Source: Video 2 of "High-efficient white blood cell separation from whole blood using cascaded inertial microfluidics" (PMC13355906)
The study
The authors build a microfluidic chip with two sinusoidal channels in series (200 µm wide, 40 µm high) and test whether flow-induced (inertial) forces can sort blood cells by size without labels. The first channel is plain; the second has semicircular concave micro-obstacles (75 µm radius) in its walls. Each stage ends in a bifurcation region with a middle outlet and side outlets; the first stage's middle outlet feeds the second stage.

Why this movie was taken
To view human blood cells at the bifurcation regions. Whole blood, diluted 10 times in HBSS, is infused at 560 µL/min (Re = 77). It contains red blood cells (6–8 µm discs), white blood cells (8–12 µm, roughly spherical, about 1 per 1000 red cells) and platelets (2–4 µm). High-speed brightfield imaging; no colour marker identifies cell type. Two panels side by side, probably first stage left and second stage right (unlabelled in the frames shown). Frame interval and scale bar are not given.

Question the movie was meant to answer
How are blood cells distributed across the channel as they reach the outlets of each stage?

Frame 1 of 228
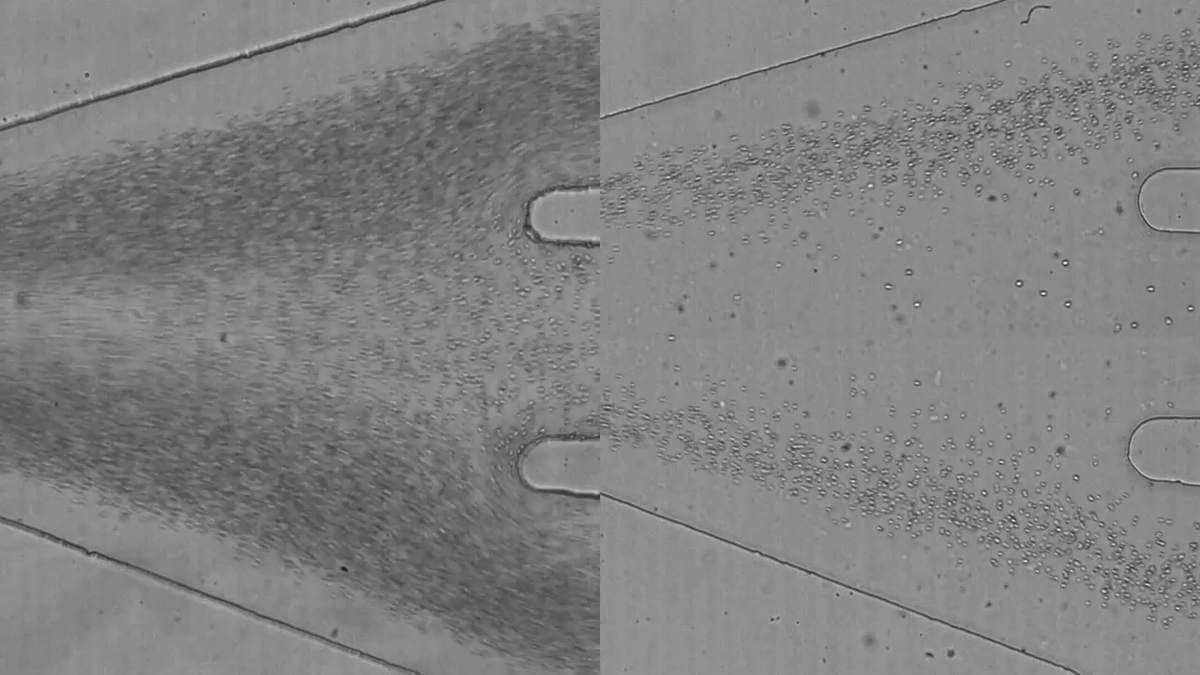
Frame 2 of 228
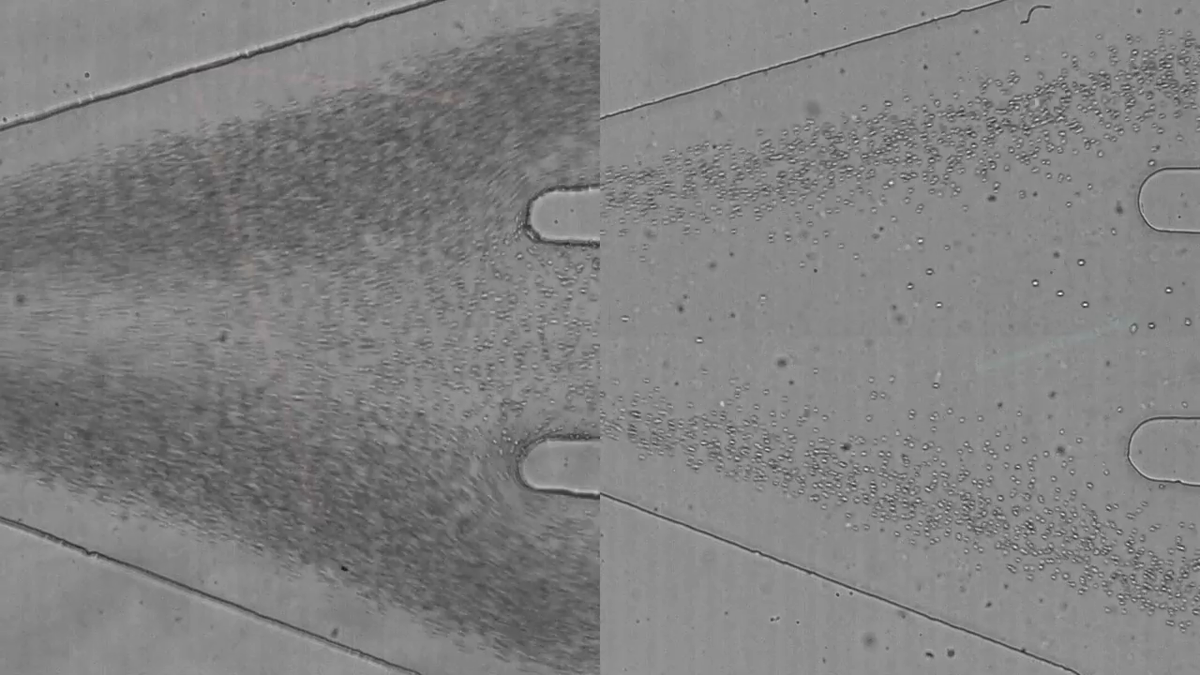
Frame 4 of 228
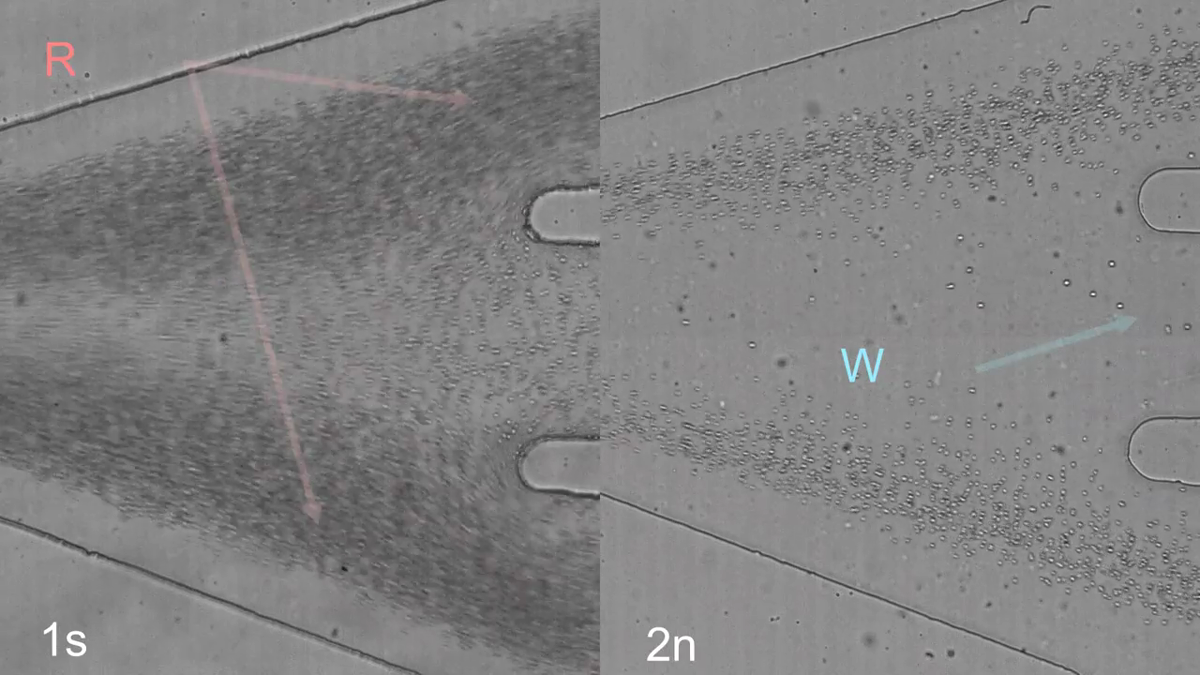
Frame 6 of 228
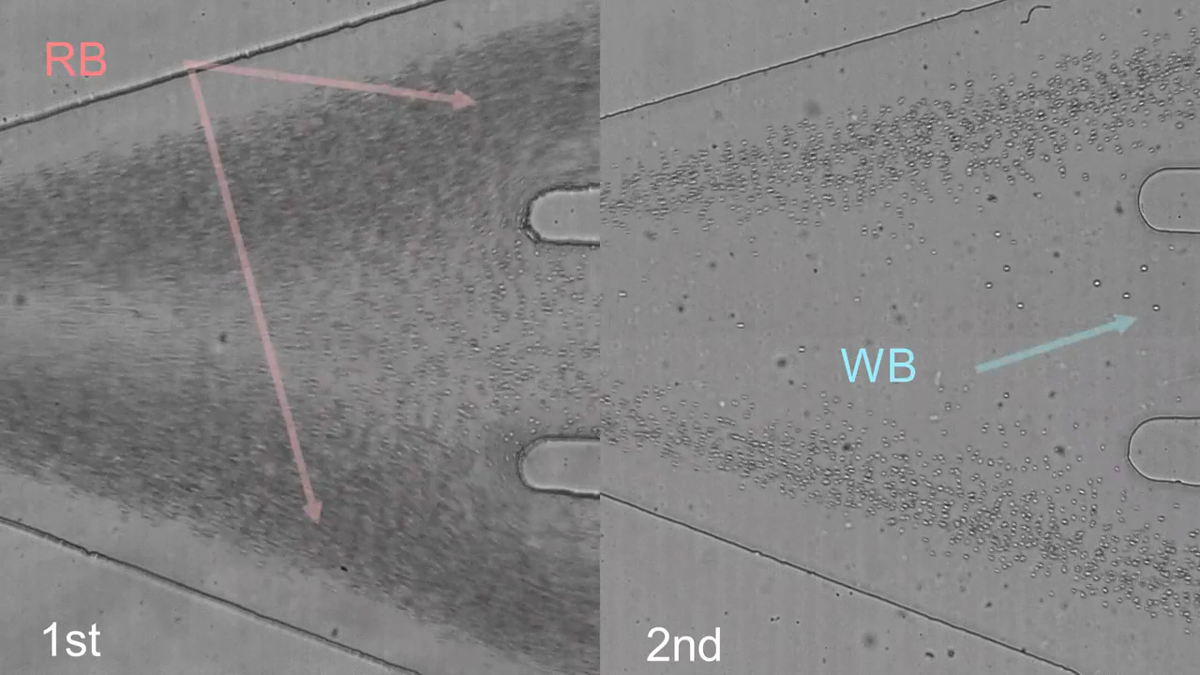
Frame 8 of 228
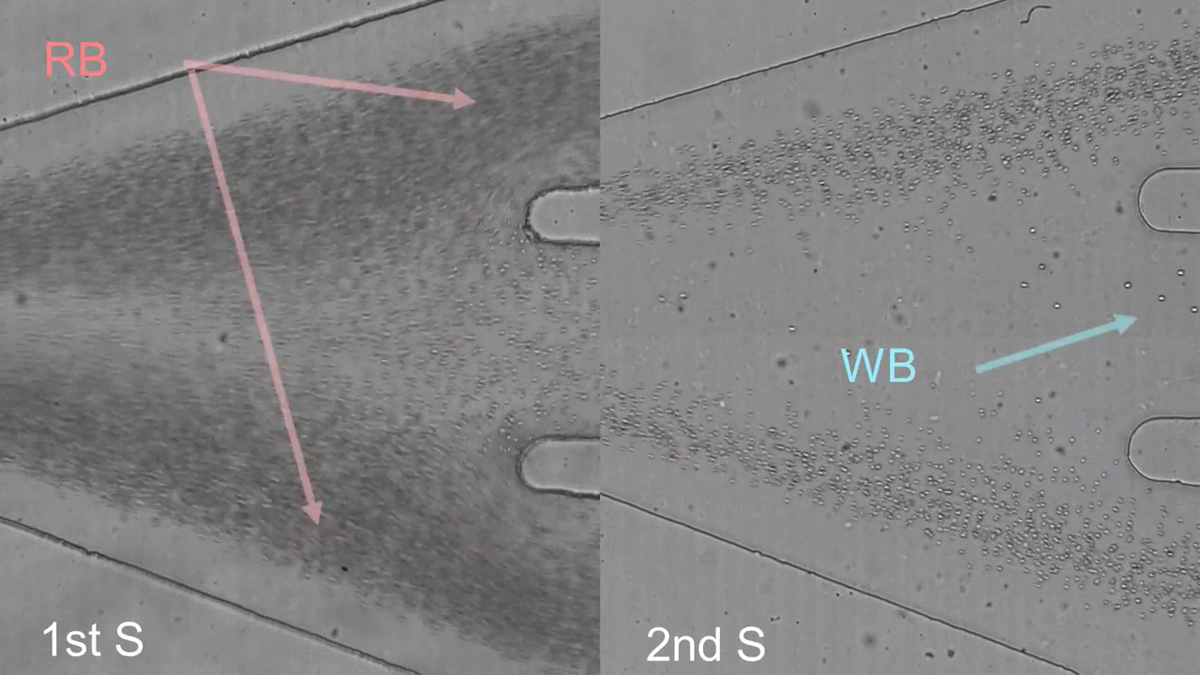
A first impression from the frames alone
Probable white cells arrive in loose bursts, while the red-cell supply does not pulse with them. Seen: round middle cells come as loose groups separated by sparse stretches (frames 55, 84, 113, 142-150 and 163-171; sparse in frames 1-13 and 33-46). My earlier counts varied about 1.5-2.3 times as much as independent arrival would give, while fringe red cells varied about as chance predicts. Groups are already formed when they enter view, and the flow only shortens and widens them. Inference: a pump pulse should modulate both cell types, so it fits poorly. Candidates are hydrodynamic trains formed in the sinusoidal channel, uneven white-cell supply from the syringe or tubing, or leukocyte aggregates pulled apart upstream. Inert beads in the companion movie also travel in strings, which favours hydrodynamics but does not exclude the others. Bursts matter because crowding could push cells toward the dividers.

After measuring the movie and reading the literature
Middle-stream blood cells arrive in short loose groups
In one short movie of a chip that sorts blood cells by size, 59 of 143 middle-stream cells arrived in loose groups of four to eight, about 2.7 times as many as chance would give; the pattern resembles the spacing that flowing particles are known to impose on each other, but its cause and the cells' identity were not tested.

The cause cannot be tested here: there is no inlet view, cell marker, frame rate, or change of concentration, stirring or anticoagulant. What follows is one clip with about 145 middle cells.

Those cells do not arrive independently. 59 of 143 came in groups of four to eight, against 22 expected, and counts in 3-8 frame windows vary about 1.5 times as much as chance predicts. Randomly arriving synthetic cells, put through the same tracking, show no such pattern, although that control lacked red-cell bands.

The time scale needs correcting. At the two upstream lines the excess lies among neighbours less than about two frames apart, with none between 2 and 10 frames once slow rate changes are controlled. What looks like a long burst is small groups passing in 1-3 frames on top of slow variation; the number of cells in the whole view is not significantly over-dispersed. Further downstream the preferred interval blurs (x=430: 1.21x, p=0.05).

Close neighbours favour an interval of 0.5-1 frame and, at the upstream line, similar lateral positions. They are rarer at contact, although part of that gap is a detection limit. Aggregates torn apart should be commonest at the smallest separations, and uneven supply would give no preferred interval.

Red-cell counts at the fringe stay far below what a shared pulse would produce, so the case against the pump holds. But red fringe cells are not random either: 35 of 128 sit in short-range groups against 14 expected. The contrast between cell types is one of degree. Middle cells cannot be called white cells with certainty either: by count, 57% of cells at the target outlet were red.

Inert beads in the companion movie also avoid very short intervals and run in same-lane strings (41 of 50 successors against 27), and 15 of 51 form groups. Their preferred interval is significant at one line of two, and their counts are not over-dispersed, with few beads to judge.

Hydrodynamic pairing and loose train formation is the best explanation, at about 60%, by inference. Against it, the spacing projected to the exit channel is 8-12 cell diameters, and very close pairs at x=220 lie at different lateral positions. The suggested consequence, crowding pushing cells sideways, was not detected.

The paper does not report this; it only suggests that cell interaction may harm separation. Trains are established for beads and pairs in simulation. This is a new case of a known kind: a caution for models that treat cells as independent.

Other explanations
1. Leukocyte aggregates pulled apart upstream: 0.15. For: groups many cells without pulsing red-cell counts; no anticoagulant or stirring is described in the text read. Against: pairs should be commonest at the smallest separations, and they are not, though detection loses some of these; beads also group. Untested.
2. Uneven supply from syringe, tubing or the stage-1 split: 0.10. For: slow rate changes. Against: groups last 1-3 frames, of order a millisecond or less (inference from flow rate and width), and supply gives no preferred interval. Untested.
3. Chance in a short clip: 0.08. Against: p<0.001 in several tests, all thirds in the same direction. For: one clip, one donor sample as far as stated, lines and windows chosen after viewing.
4. Detection or compression artefact: 0.05. Against: synthetic cells are flat, cells visibly separate, no repeated frames in this panel. For: red fringe cells through the same pipeline also show some short-range grouping.
5. Pump or flow pulsation: 0.02. Against: red-cell variance, no period (p=0.51), steady displacement.

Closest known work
Nearest: PMC7918237 (opened, passages): spheres in square channels at Re 5-280 form trains with spacing regulated by interparticle forces. Same: longitudinal ordering with inertial migration. Differs: rigid beads, straight square channel, no blood.
PMC10807000 (opened, passages): simulated soft particle pairs; states that axial ordering into trains is established and that pairs converge to an equilibrium distance, in linear or staggered form. Same: mechanism for deformable particles. Differs: simulation, two particles.
PMC13118628 (opened, passages): proposes that long-range hydrodynamic interactions at high blood-cell loading broaden the focused stream in spirals. Same: cell interactions in blood sorting. Differs: lateral broadening, no arrival statistics.
PMC10278993 (opened, keyword passages only): sinusoidal channel with asymmetric obstacles; no passage on trains, clusters or spacing was returned.
Left as new: only arrival statistics for about 145 middle cells leaving an obstacle-lined sinusoidal channel fed with diluted blood. Searches covered open titles and abstracts only.

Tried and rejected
Pump periodicity: none (p=0.51). Shared red and middle-cell pulse: rejected by variance; band-energy correlations 0.00 and -0.08. Crowding pushing cells toward dividers: no correlation at three lines. Bursts at 2-10 frames: no excess after jitter control at x=120 and 220. Whole-view counts: not significant. Contrast as a cell-type label: middle median 243 exceeds the sparse fringe (162-183), but the dense fringe also gives 243 because neighbours overlap, so it does not identify cells. The idea that red fringe cells are strictly random: rejected, they group weakly. Not done: tracking middle cells in stage 1, synthetic control with red-cell bands, bead-cell comparison at matched numbers.

